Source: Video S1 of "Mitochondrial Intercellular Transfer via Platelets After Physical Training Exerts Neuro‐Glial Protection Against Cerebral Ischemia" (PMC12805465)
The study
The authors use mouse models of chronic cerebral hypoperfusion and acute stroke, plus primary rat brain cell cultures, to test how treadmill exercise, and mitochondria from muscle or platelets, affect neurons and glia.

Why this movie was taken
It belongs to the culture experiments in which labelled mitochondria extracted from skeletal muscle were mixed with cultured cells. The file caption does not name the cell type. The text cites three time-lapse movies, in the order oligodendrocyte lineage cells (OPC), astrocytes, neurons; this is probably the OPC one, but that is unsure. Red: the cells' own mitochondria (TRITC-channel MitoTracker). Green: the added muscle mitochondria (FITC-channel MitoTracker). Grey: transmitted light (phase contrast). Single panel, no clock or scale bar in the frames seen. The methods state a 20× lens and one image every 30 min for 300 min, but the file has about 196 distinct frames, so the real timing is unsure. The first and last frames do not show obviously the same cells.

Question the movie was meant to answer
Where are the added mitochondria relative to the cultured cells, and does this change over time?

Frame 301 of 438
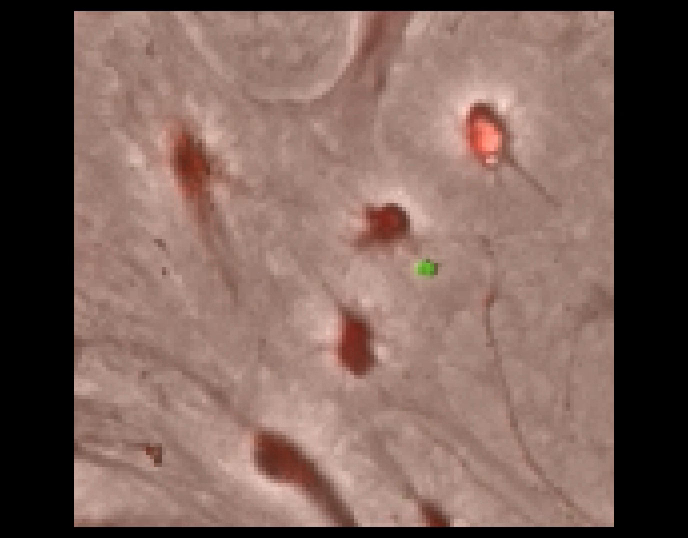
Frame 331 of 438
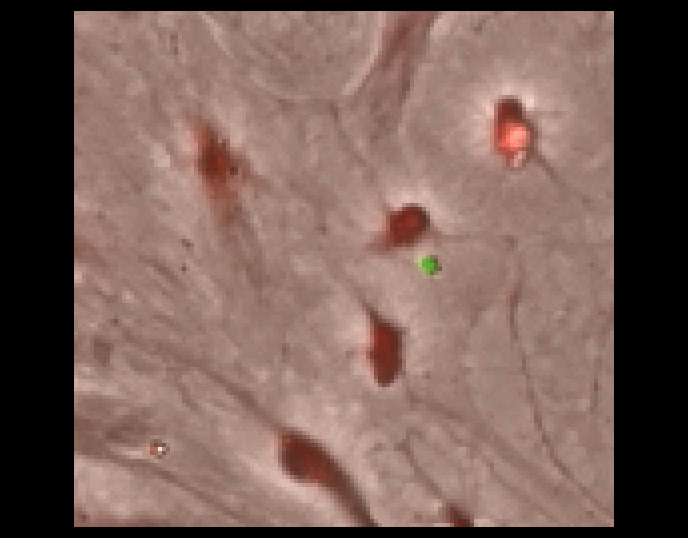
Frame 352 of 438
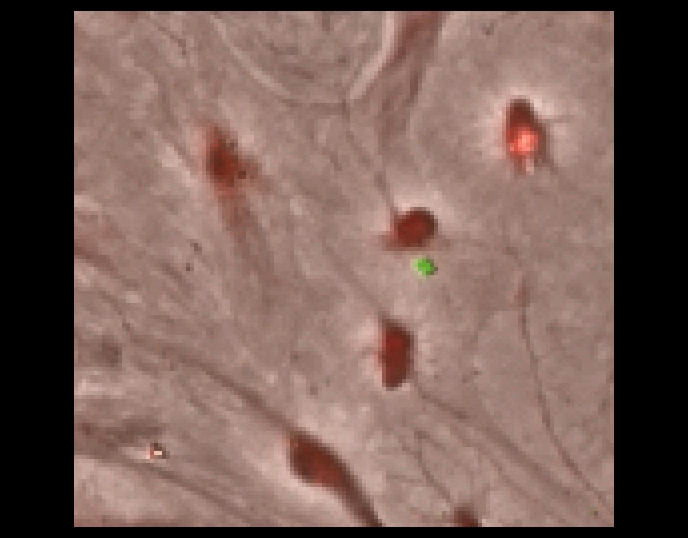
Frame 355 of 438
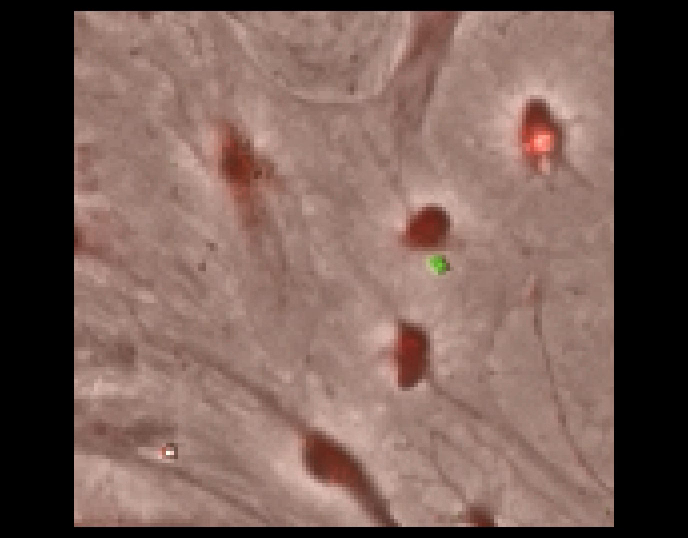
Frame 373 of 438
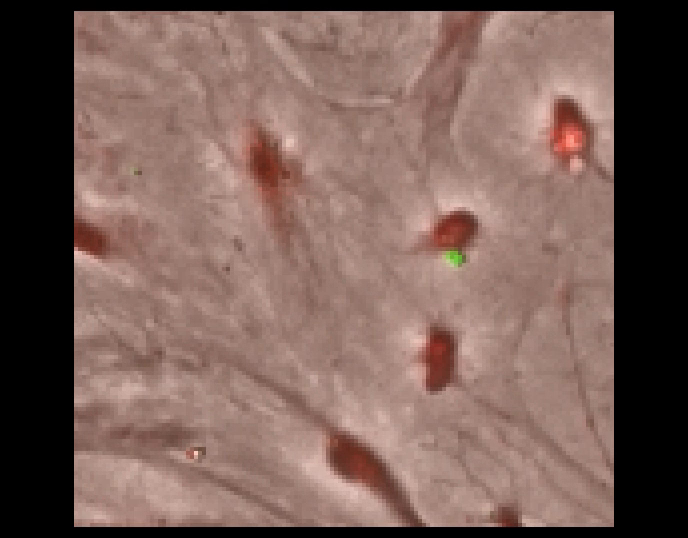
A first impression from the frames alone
A distant unlabelled particle slips against the drift with the aggregate, then the two part company. Seen, by eye from the contact sheets: between about 298 and 360 the refractile particle lags behind a fixed dark speck on the flat layer and behind the large elongated cell. The lag is in the same direction as the aggregate's and of roughly similar size, over half a cell body. While slipping, the particle switches between dark and bright, as if tumbling. No process-bearing cell visibly pulls it. Inference: much of the aggregate's approach may be shared surface transport, such as medium flow, drag, or rearward flow of the flat cell membrane, not towing by the target cell. After about 373 the particle stops lagging and slightly catches up, while the aggregate keeps moving inward onto the cell. Only this last step then looks specific to the cell. The particle acts as an accidental control that the notes do not use.

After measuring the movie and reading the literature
Debris speck slips briefly, but not with aggregate
One bit of debris far from the green mitochondrial clump does slide across the cell layer in the same direction for a while, but it stops and reverses while the clump keeps going and other specks stay put, so it is weak evidence that the clump was carried by a shared current; what moved either object was not tested.

No experiment in this file tests a cause: there are no beads, no blocked flow and no actomyosin inhibition. It offers one debris particle and one mitochondrial clump, in one movie.

The sighting is right. With picture drift removed, the particle slides 34 px left between frames 298 and 360 while the clump moves 37.5 px and the elongated soma 1 px. Between 373 and 409 the particle moves 3 px back and the clump goes on 18 px. The particle also turns dark and bright again. It is not green, but it is redder than background, so 'unlabelled' is not established.

The suggestion that both are carried by one moving surface or current is not supported. Of 25 lasting specks between 262 and 358, only these two go more than 20 px left; 151 cell-free tiles have a median shift of +2 px. In three of six windows after 244 the particle stops or reverses while the clump advances 14-18 px, and four trackers agree on this. The clump advances about as fast when the particle slips (14.4 px per four steps) as when it does not (12.0).

Several results pull the other way. The two start within 12 frames of each other, and their window movements correlate at 0.42-0.48. Two other specks, near red cells, drift 16-19 px left. One poorly matched tile beside the particle moved -17 px.

Nor can I replace shared transport with towing. The target's red process points at the clump early, but the frame of contact ranges from about 292 to 364 with threshold, the gap reopens at 310-328, and the clump had already moved about 30 px by 292. The dark lobe beside the particle does not move with it. What moved each object remains unknown. Two separate local movements is the best reading, at about 70%; rearward flow of a shared cell surface, perhaps invisible in phase contrast, keeps about 15%.

In the OPC movie three debris rings show only common drift; the neuron movie was not tested. The paper shows this field as the astrocyte row of Figure 5C, cropped so that the particle is absent; Figure 6C is the neuron series. The passages read do not mention the particle. Carriage of surface-bound beads over cells is known (PMC5299216), and engulfment of attached isolated mitochondria has been filmed (PMC4190914). What is left is a single slipping speck, of low interest, useful mainly as a warning that direction alone does not show attraction to a cell.

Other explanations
Shared rearward flow of one flat cell surface, about 15%. For: same direction, onsets 12 frames apart, early approach precedes visible red contact, and bound beads are carried this way on other cells (PMC5299216). Against: 3 of 6 windows disagree, the particle reverses, and 23 of 25 specks do not slip more than 20 px. Specks may be inside or under the layer, and phase texture need not show cortical flow, so it is not excluded.
Shared medium flow or drag, about 5%. For: same direction. Against: two stops and a reversal while the aggregate continues.
Registration or splice artefact, under 5%. Against: the particle moves relative to the elongated soma (-44 against -2 px), and the result holds in 4 of 4 trackers. Against this rejection: the poorly matched -17 px tile.
Particle carried on a moving fold or process (a possible form of the best reading). A dark lobe lies beside it, but the lobe's edge does not track it: f328-364 edge 164 to 164 while the particle goes 177 to 157; f376-388 edge +25 while the particle goes -8. The test came out against it; a thin unseen process is untested.

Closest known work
Nearest: PMC5299216 (opened at passages). Coated beads on 3T3 lamellipodia are carried rearward at the speed of actin flow. Same: a surface particle carried directionally. Differs: known cell edge, high resolution, inhibitors. Left as new: only that one debris particle on an astrocyte culture slips, stops and reverses beside an approaching mitochondrial clump, cause unknown.
PMC4190914 (opened at passages): time-lapse of isolated mitochondria attached to cells and actively engulfed. Differs: no debris comparison in the passages read.
PMC13030966 (opened at passages): MitoTracker dyes, including Green, transfer without mitochondria; a caveat for colour, not for motion.
PMC7686466 (search opening only): astrocytes phagocytose debris under static and flow conditions.
PMC2518865 (search opening only): directed movement of virus particles along actin-rich protrusions.

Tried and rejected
Field-wide flow: not found. Lagged velocity correlation: weak, flat. Loose speck tracker: 282 tracks dominated by texture noise, not used; an earlier run gave no output. First particle tracker jumped onto the dark lobe after f346 and was replaced, then checked with three more. My earlier claim that the particle rides the visible dark lobe: tested and dropped. My earlier claim that the target's process meets the clump by f292-304 and draws it in: contact time depends on threshold and motion starts earlier, so dropped.

